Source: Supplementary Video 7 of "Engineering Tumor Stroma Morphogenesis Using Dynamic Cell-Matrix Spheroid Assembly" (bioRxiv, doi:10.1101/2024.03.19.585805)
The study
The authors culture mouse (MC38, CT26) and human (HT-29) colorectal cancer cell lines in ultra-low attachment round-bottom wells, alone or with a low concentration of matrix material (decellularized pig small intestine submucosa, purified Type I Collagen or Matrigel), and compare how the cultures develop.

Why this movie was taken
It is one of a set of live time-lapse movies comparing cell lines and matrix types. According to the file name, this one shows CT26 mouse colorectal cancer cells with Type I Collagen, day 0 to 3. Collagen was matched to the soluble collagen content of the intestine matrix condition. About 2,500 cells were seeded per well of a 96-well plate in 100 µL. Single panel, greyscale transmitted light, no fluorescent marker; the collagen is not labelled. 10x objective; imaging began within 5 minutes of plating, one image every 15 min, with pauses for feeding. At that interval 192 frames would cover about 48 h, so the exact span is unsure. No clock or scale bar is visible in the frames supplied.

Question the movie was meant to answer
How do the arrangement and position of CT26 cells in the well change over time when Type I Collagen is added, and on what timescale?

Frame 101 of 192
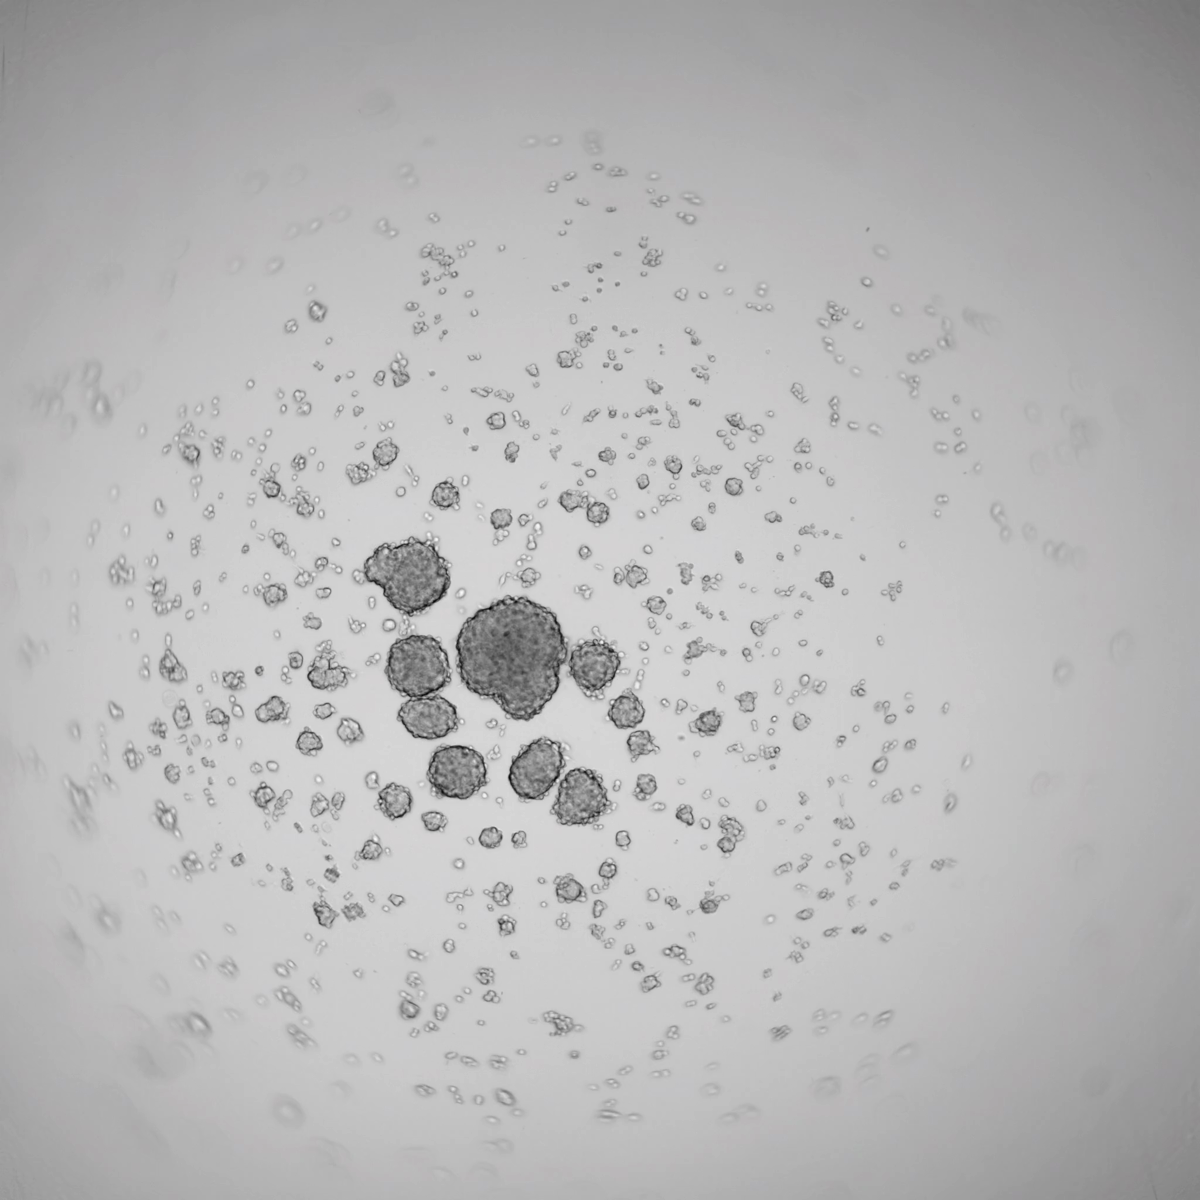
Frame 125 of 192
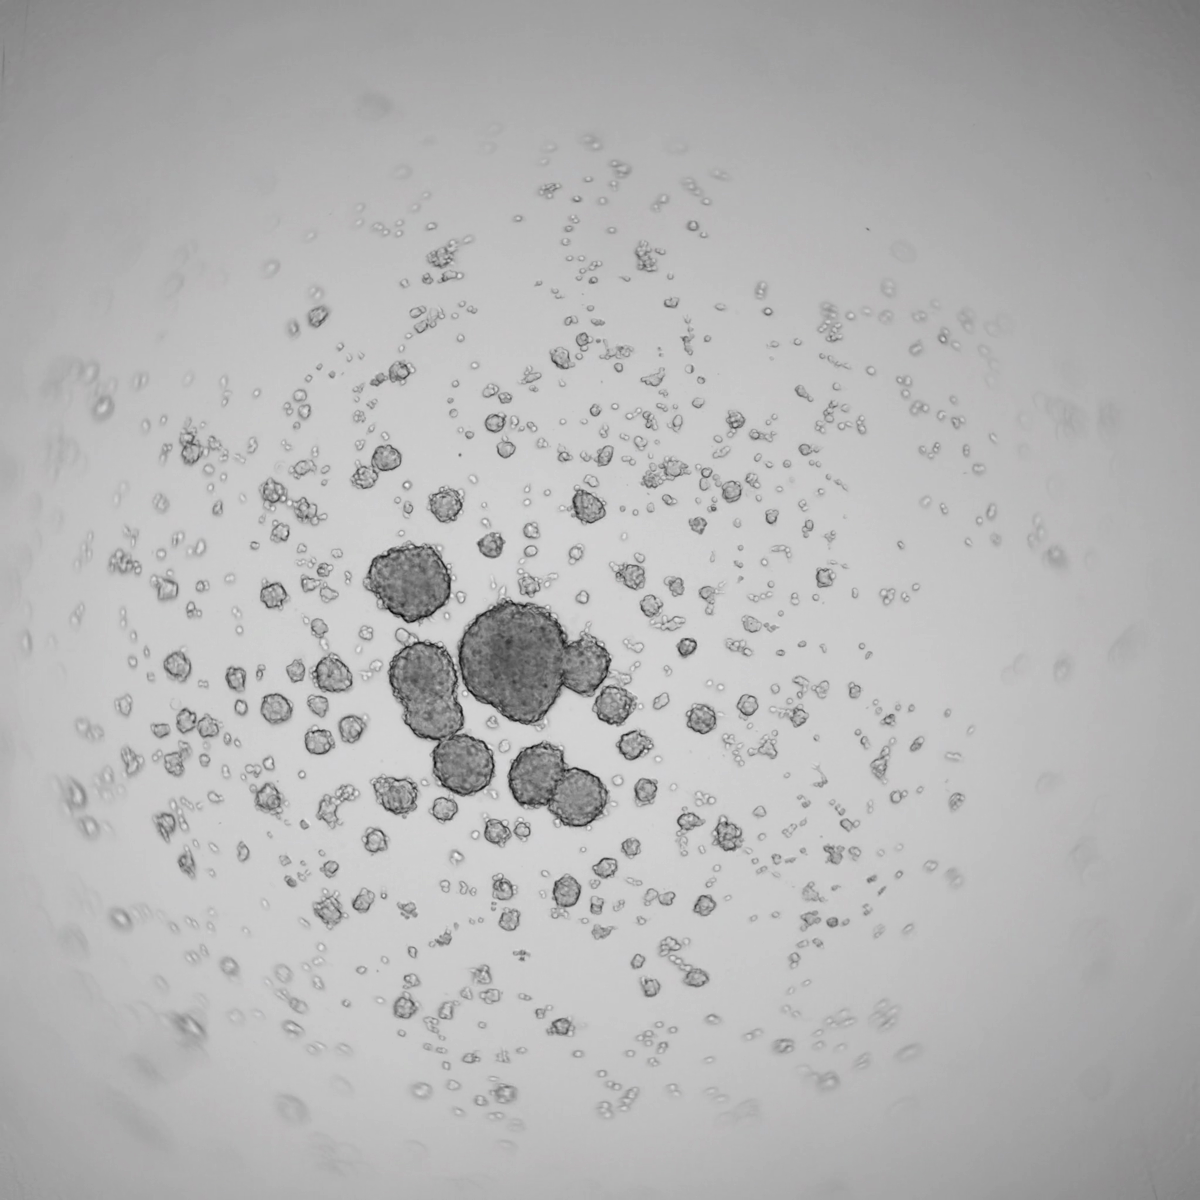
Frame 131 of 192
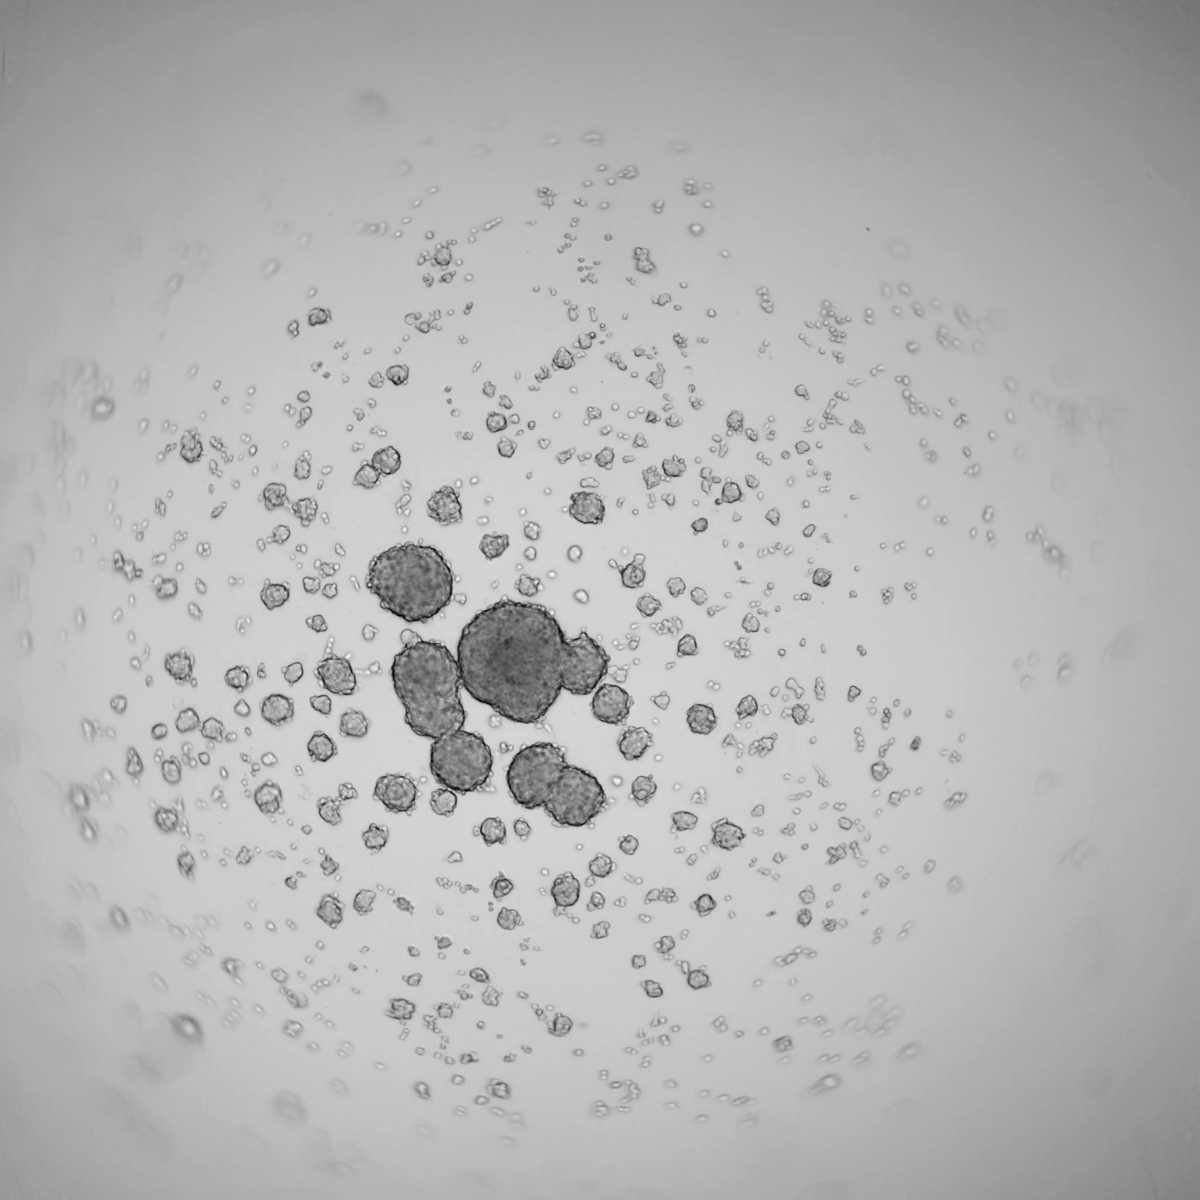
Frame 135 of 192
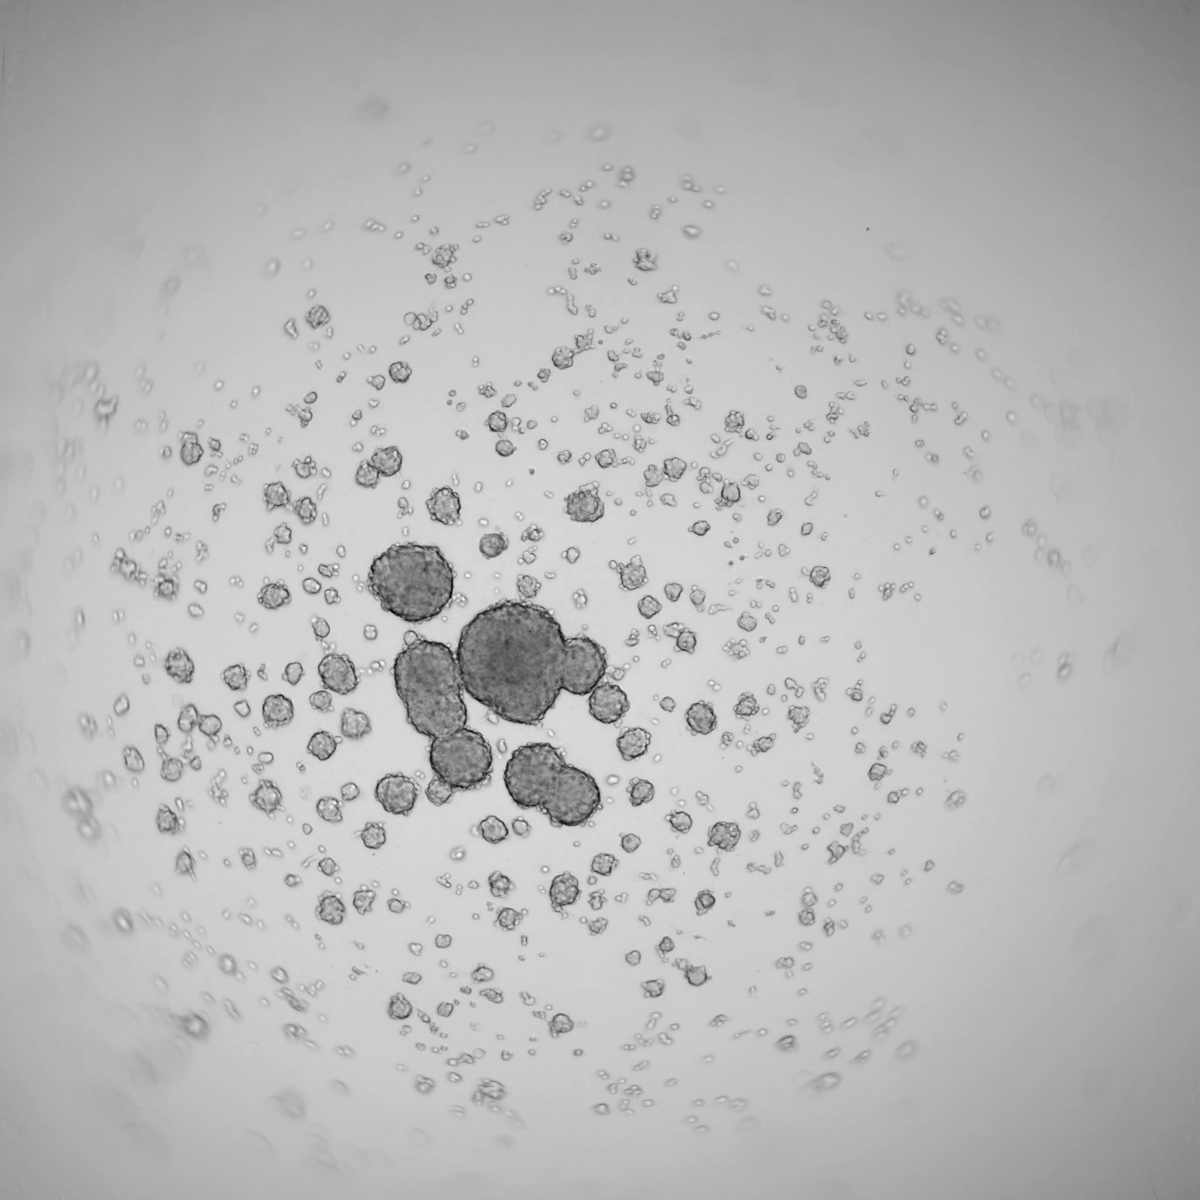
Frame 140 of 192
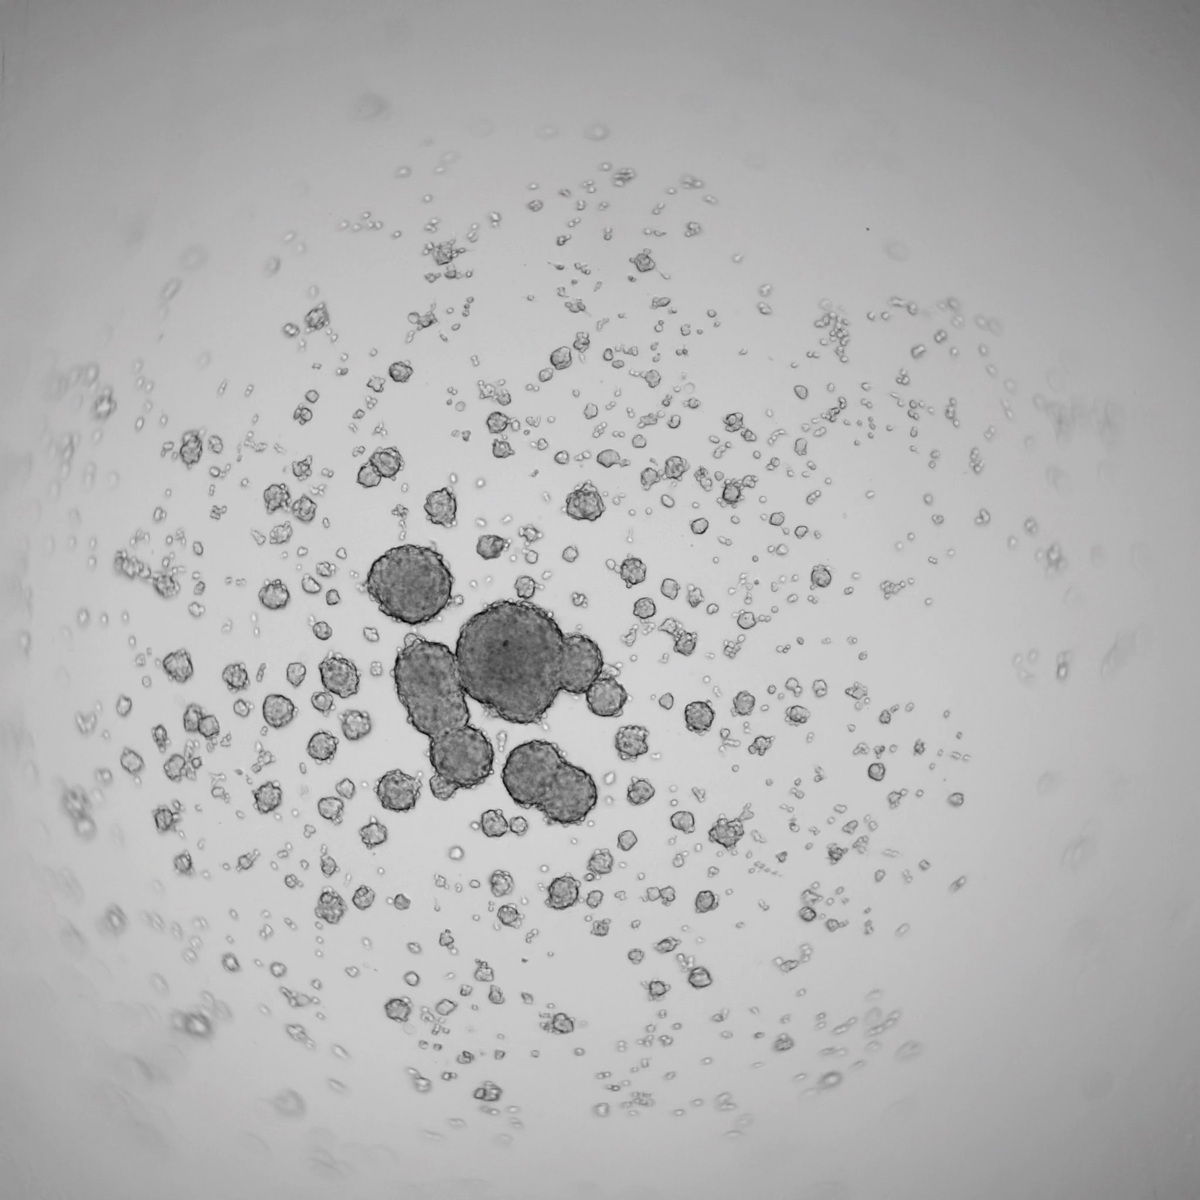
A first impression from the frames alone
Slope clusters drift inward late, fastest beside the core and slowest far out. After many hours of holding position, clusters on different sides of the core shift toward it. Earlier notes measured the largest movement beside the core and the smallest farther out, while bodies above the core move down and those below move up. Sliding down a round bowl should be fastest on the steep outer wall, so this profile argues against simple sliding. A contractile pull from the core through unseen collagen would fit. Stronger anchoring of outer clusters, or growth and merging that shift cluster centres, could also produce it.

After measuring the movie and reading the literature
Tumour clusters creep inward, fastest near the core
In one well of mouse colon cancer cells with dilute collagen, 214 of 250 tracked small clusters crept toward the central cell mass, and those nearest it moved fastest; this is not what simple sliding down a bowl should give and fits a pull from the centre, but neither the force nor the matrix was seen during the movie.

The tests that would prove a pull (labelled collagen or beads, a myosin inhibitor, a laser cut) cannot be run on these files. The one that could, telling pull toward the core from motion toward the well bottom, failed because the two nearly coincide. What follows rests on one well.

Small CT26 clusters do creep toward the central mass. Of 250 tracks, 214 move inward: all 37 within 200 px, 82 of 98 at 300-430 px, but only 13 of 22 farther out, where no direction can be claimed. Counting each cluster once gives 168 of 194. Median speed drops from about 0.30 to 0.09 px per frame by 430 px, and the decline appears in 11 of 12 sectors. A fixed plate mark moves 0.4 px at most. Strict tracks and independent patch matching agree. The motion is not sudden: there is no profile before frame 55, a weak one to frame 131, and a strong one after that.

Simple sliding should be faster on steeper wall and for larger clusters. Neither is seen. Tested on sectors left out of the fit, a 1/r law explains 44% of the motion, constant speed 36%, and speed rising with distance 24%. So rising speed is disfavoured, while the exact law is not settled.

A central pull through an unseen matrix layer fits best, at about even odds. CT26 bodies contain collagen fibres by day 7, but nobody saw matrix between clusters during the movie. Outer clusters being held more firmly, or neighbours merging step by step, remain live.

The other movies limit the claim. MC38 with Collagen I shows the profile at frames 60-94, then loses it and partly reverses. CT26 with Matrigel shows the same sign, faster, in few clusters, so collagen I is not required. With the intestinal matrix, CT26 and HT-29 open a central void, and early on their outer clusters move inward faster with distance, the opposite trend. Cells alone leave nothing to test.

The authors already report directed motion to the well centre and propose a guiding mesh. I found no speed profile in the text, Figures 2 and 3, or supplementary pages 10, 12, 13 and 18. Spheroids pulling dense collagen and clusters converging in dense Matrigel are known. What is left as new is a measured radial velocity profile at low collagen dose. The cause is untested.

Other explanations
1. Inward bias from gravity or plate movement, with outer clusters more firmly held: about 25%. For: methods suspect plate movement altered assembly; loose clusters in Matrigel travel fast; in SIS movies outer clusters can move inward faster with distance. Against: drag must rise steeply with radius; no size effect. Wall slope was assumed, not measured.
2. Active migration or local pairwise coalescence with larger neighbours inward: about 18%. For: short-range residual correlation; large bodies alone fit as well as the centre (R2 0.46); clusters on both sides of the upper island move toward it (17.2, n=20; 8.2, n=9). Against: counting small clusters too worsens the fit (0.35); directed motion persists to 430 px.
3. Growth, merging or segmentation shifting centres: under 5% as main cause, though the low-growth subset is only 37 tracks.
4. Stage, focus or magnification: under 2% (one mark).
5. Size- and slope-driven sliding alone, or a uniformly shrinking sheet: disfavoured (proportional to r, R2 0.24).

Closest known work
Nearest: the source itself, PMC11188064 (read by DOI): same directed motion and mesh idea; no radial speed profile in what I read. PMC10483614 (opened): clusters in dense Matrigel move directionally toward each other with interaction at a distance; pairwise, with protrusions, different cell lines; says bulk spheroid movement was not detected in part of its collagen/gel tests. PMC7192581 (opened): single spheroids pull polymerised collagen with bead displacement falling as a power law (-2 linear 3D, shallower near the spheroid at high contractility). PMC8358442, PMC11078555, PMC4896628: search results only, not opened. Left as new: a measured radial velocity profile of satellite clusters around a core at low collagen dose, in one well.

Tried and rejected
First segmentation merged objects (43 tracks); replaced. Four-movie run gave no output; redone singly. Mass-weighted sink from every cluster: worse (0.35). Core versus well bottom: not separable here; in MC38+Collagen I the core fits slightly better than an approximate well centre at 101-130 only (rho -0.24 vs -0.15) and both fail later. Stronger laws (r^-2) fit worse than 1/r; constant speed not far behind. HT-29+SIS frames 131-160 show very fast inward motion (151-178) after many blurred frames; set aside as probable disturbance, not proven. My earlier wording that the SIS movies show no inward motion was too strong, and 'non-gelling dose' was too absolute; both narrowed.

